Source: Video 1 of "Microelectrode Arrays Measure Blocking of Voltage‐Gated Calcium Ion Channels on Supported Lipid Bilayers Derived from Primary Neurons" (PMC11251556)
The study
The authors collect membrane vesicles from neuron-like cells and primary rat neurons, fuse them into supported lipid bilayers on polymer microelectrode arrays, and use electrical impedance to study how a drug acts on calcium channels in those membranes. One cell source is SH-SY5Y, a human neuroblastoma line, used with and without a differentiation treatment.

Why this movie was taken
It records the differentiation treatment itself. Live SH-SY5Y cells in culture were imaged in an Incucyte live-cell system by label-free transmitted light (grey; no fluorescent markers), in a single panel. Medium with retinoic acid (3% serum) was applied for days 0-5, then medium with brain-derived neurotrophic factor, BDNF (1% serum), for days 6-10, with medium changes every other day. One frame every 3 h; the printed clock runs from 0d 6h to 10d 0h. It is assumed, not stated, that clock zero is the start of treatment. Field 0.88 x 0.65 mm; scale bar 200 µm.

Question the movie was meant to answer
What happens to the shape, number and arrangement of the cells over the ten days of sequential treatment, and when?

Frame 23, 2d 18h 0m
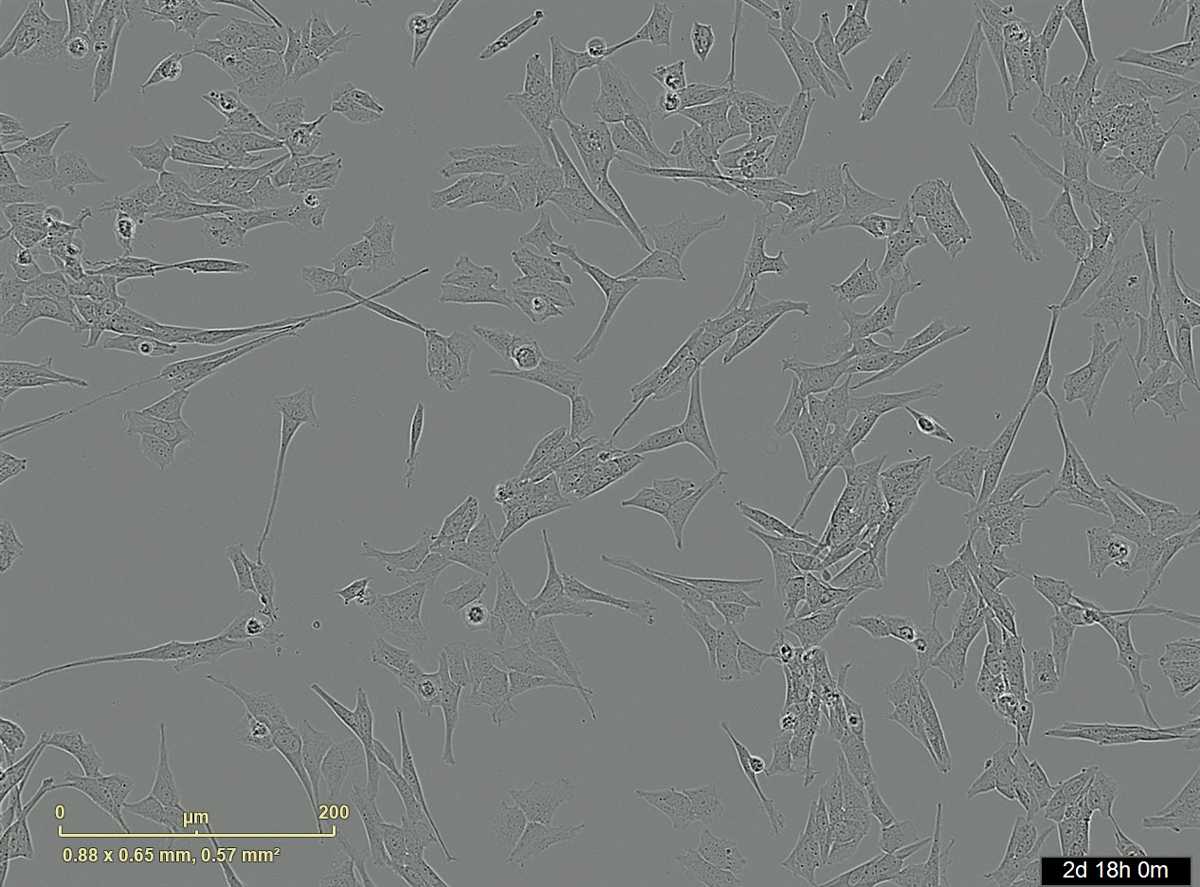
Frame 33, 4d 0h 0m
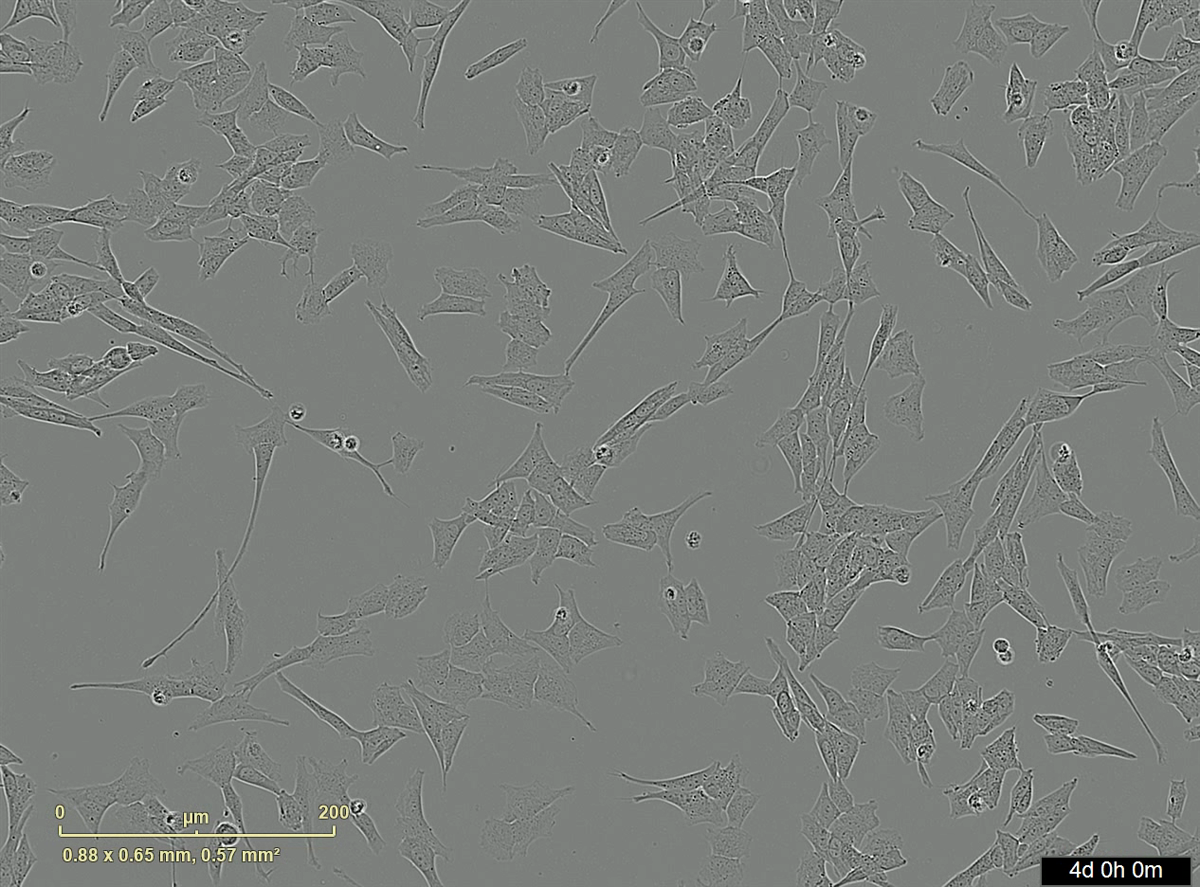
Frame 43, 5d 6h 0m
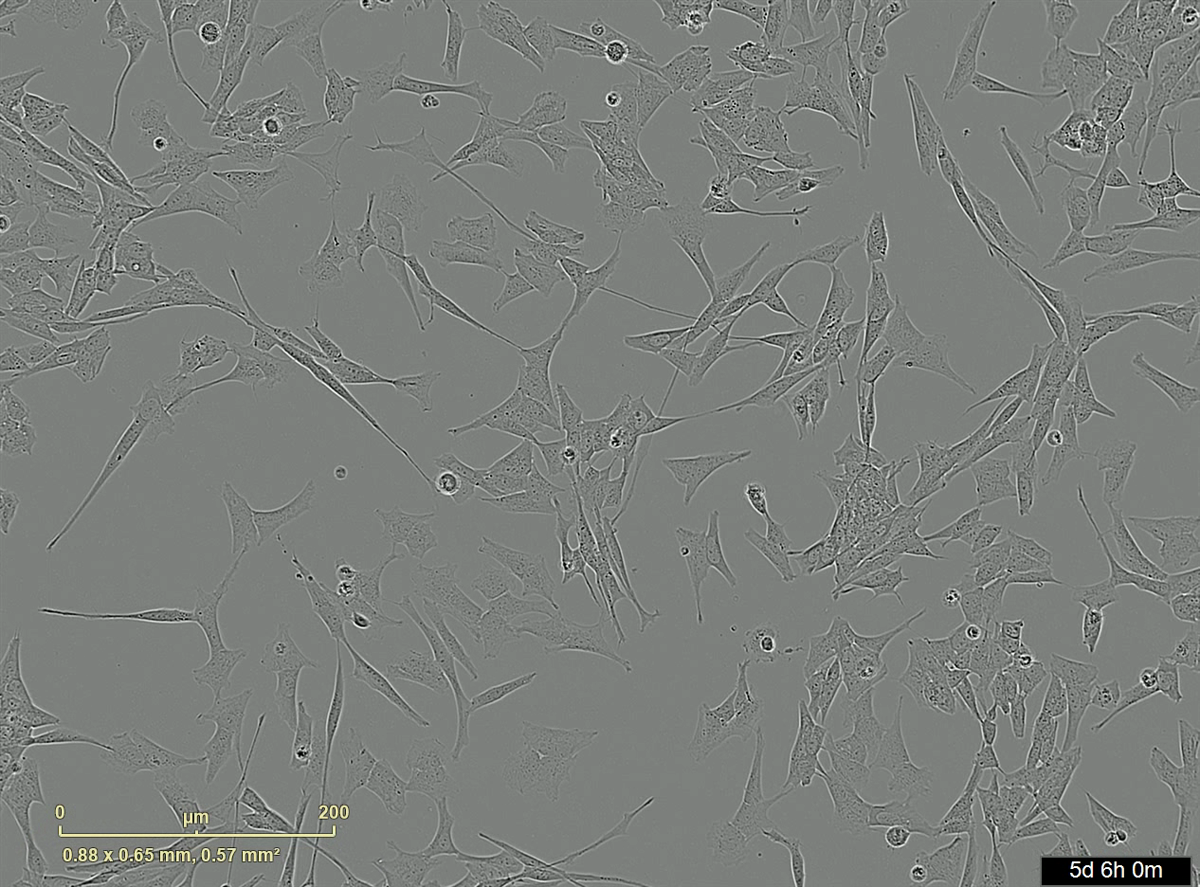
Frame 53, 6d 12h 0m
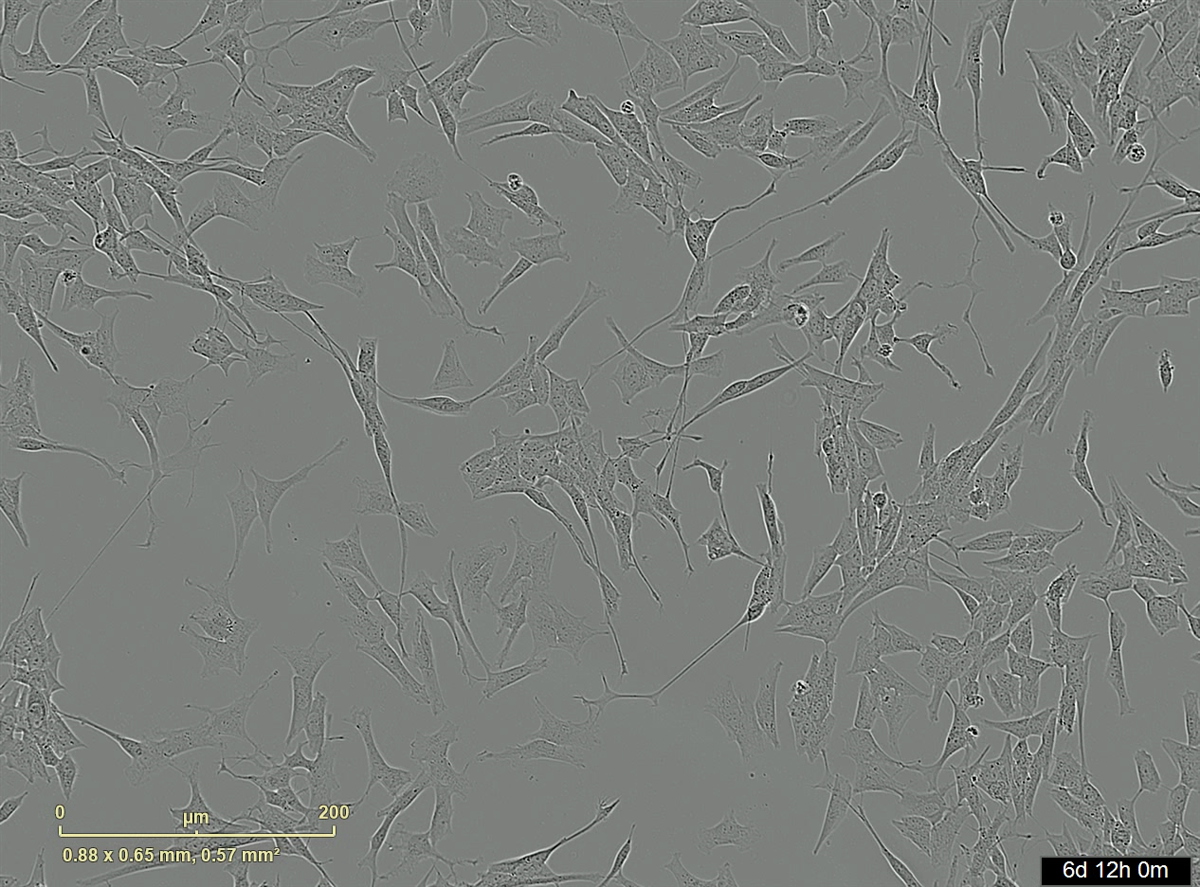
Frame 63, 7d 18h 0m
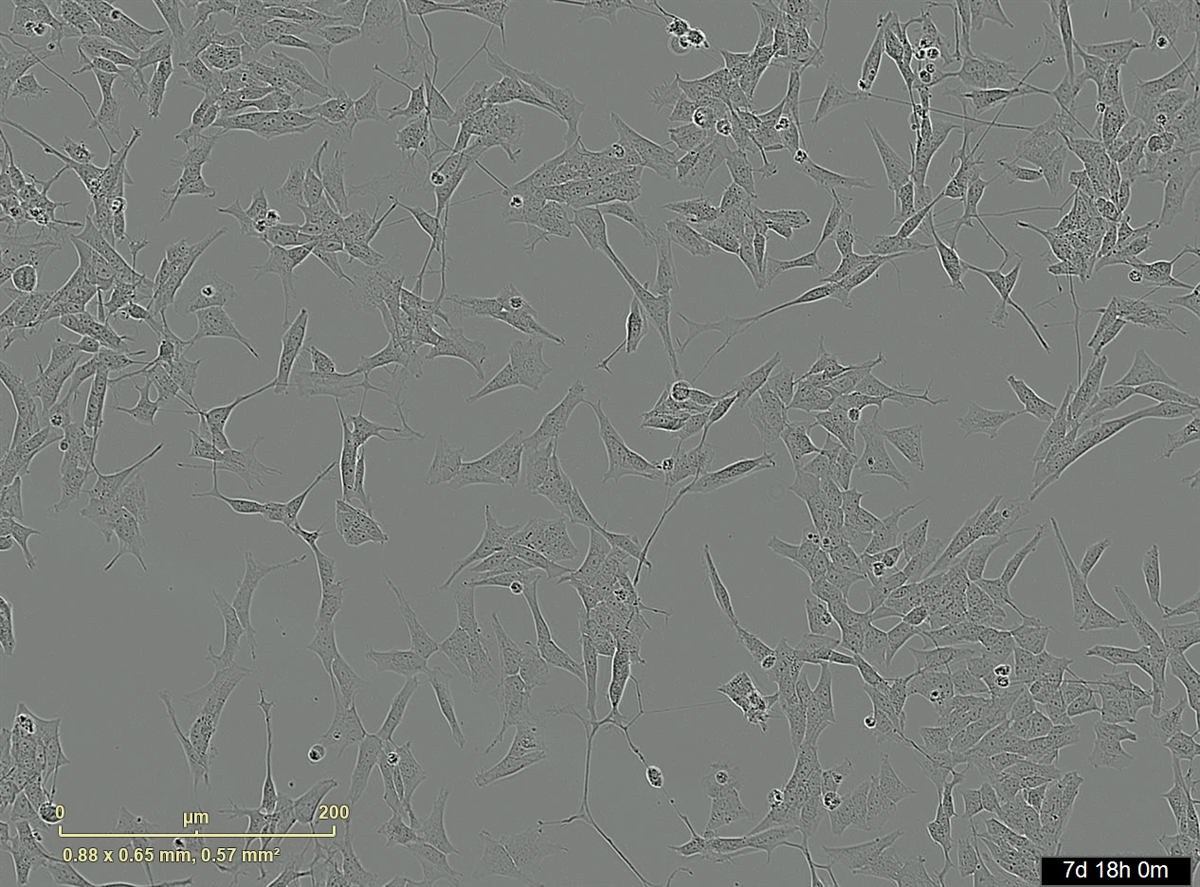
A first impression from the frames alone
The same feeding event seems to cause retraction on day 2, outgrowth on day 6, and loss then regrowth on day 8. Seen: at 1d 21h most attached cells pull in their edges and look ragged, with re-spreading visible by 2d 3h. After the 6d 0h clearance the cells become slim and put out fine processes within about 9 h. At 8d 0h fine processes shrink and recover by 8d 6h. No comparable change is obvious near day 4. Established: fresh serum lipids such as LPA can retract neuroblastoma processes through RhoA, and lower serum or neurotrophin favours extension. Inference: the response may depend on medium composition and on how far the cells have differentiated. The early retraction could be a serum-lipid pulse, and the later outgrowth a TrkB or Rac response in primed cells. If so, membranes harvested at different hours after feeding could come from cells in different states.

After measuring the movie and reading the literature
Cells briefly retract around most medium changes
In one filmed field of neuroblastoma cells, thin processes were briefly lost around two of four medium changes (days 4 and 8), flat cell edges drew in around a third (day 2), and the strong growth after day 6 followed a switch of the whole medium, so the first reader's reversal of the response is not supported; the cause is untested.

The deciding test, a mock exchange, cannot be run here, and feeding hours are not published. What follows separates what is seen from what causes it.

The first reader proposed retraction on day 2, nothing on day 4, outgrowth on day 6, and loss then regrowth on day 8. I ranked each event frame against 39 frames away from any exchange. Three of four exchanges stand out. On day 8 process length falls 41-46% and recovers in the next frames, in all six image tiles, the deepest dip of the comparison. On day 4, supposedly silent, it falls 34-38%, also deeper than every comparison frame, in six tiles of six. On day 2 flat edges draw in, area falling 8-9% in six tiles, with no process loss. Day 6 is equivocal: a 17% dip at one threshold, 9% and rank 6 of 40 at the other. The outgrowth over the next 9 h is clear.

Several results go against my reading. Averaged over three frames, the day-4 fall is only 18%, and no-feed windows reach 13%. A no-feed frame with a field jump gives an area dip as large as day 2's, so that event rests on visible shape change; its frames are also slightly soft. The day-8 frame is sharp.

A reversal of sign is thus not supported: retraction comes first on days 4 and 8, in retinoic-acid and in BDNF medium. The day-6 growth cannot be assigned to TrkB or priming, because wash, base medium, B-27, serum and BDNF changed together. The other two movies contain no feeding.

The paper schedules exchanges on days 2, 4, 6 and 8. Its Figure 2b shows small confluency dips near days 2 and 4 in differentiated wells and near days 6 and 8 in controls without either drug. This favours a generic exchange response, but imperfectly: controls do not dip on days 2 and 4, and confluency does not measure processes. I put handling at about 60% and serum lipids at about 25%, both inferred; S1P can retract neurites within 15 min in other neurons.

The nearest opened paper, PMC10233976, attributes impedance spikes in the same line to full medium replacement. What remains new is which structure is lost at which stage, one exchange each in one field. Practical interest is modest: a few hours after feeding may be a poor time to score shape.

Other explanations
1. Serum lipid (LPA or S1P) retraction through RhoA. About 25%, untested. For: serum in every exchange; S1P retracts sensory-neuron growth cones within 15 min through RhoA/ROCK (PMC5641356). Against: the largest process loss came at 1% serum (day 8); but day-8 cells had more process to lose, so not excluded.
2. Reversal with differentiation state, TrkB/Rac outgrowth in primed cells. About 10% for some state-dependent sign change. For: post-exchange growth is by far longest-lasting at day 6, and day 6 has the weakest dip of the process events. Against: days 4 and 8 both retract first, day 8 in BDNF medium. Day-6 growth is confounded: DPBS wash, Neurobasal, B-27, lower serum and BDNF changed together.
3. Focus, drift or reframing. Under 2% for day 8; low for day 4; about 10% for the size of the day-2 area loss, given soft frames and the frame-40 counterexample, although cell shapes do change.
4. Washing off of loose cells: explains fewer rounded objects (146 to 98 at day 4), not shape change in cells that remain.

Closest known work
Nearest: PMC10233976 (opened). SH-SY5Y with retinoic acid on impedance plates; spikes and shifts at days 3 and 6 attributed to full medium replacement. Same: line, drug, response to exchange. Differs: no images, direction of cell shape change not given. What is left as new: only which structure is lost at which exchange.
PMC10988288 (opened): neurites 35% shorter by day 8 in low serum/RA, longer after BDNF + db-cAMP medium. Same: growth after the neurotrophin switch. Differs: days apart.
PMC5641356 (opened): S1P retraction in sensory and motor-neuron-like cells, within 15-60 min, not SH-SY5Y or feeding.
PMC11534981 (opened): RA/BDNF protocol, no post-feed dynamics in passages read.
PMC9826846 (opened): PC12 half-feeds, no retraction in passages read.

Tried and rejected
- "Retraction at every exchange" narrowed to 3 of 4 after the whole-movie null test.
- Ridge-filter length and width-based thin area show the day-4 and day-8 dips but are noisier.
- Possible fifth event at 8d18h-8d21h (rounded objects 226 to 149, field jump): no clear retraction by eye.
- 4d21h area drop: set aside as a field jump, but kept as a counterexample to the area measure.
- Blur as a cause of the day-8 loss: not reproduced.
- Nine literature searches found no direct report of feeding-induced neurite retraction; weak evidence of absence.

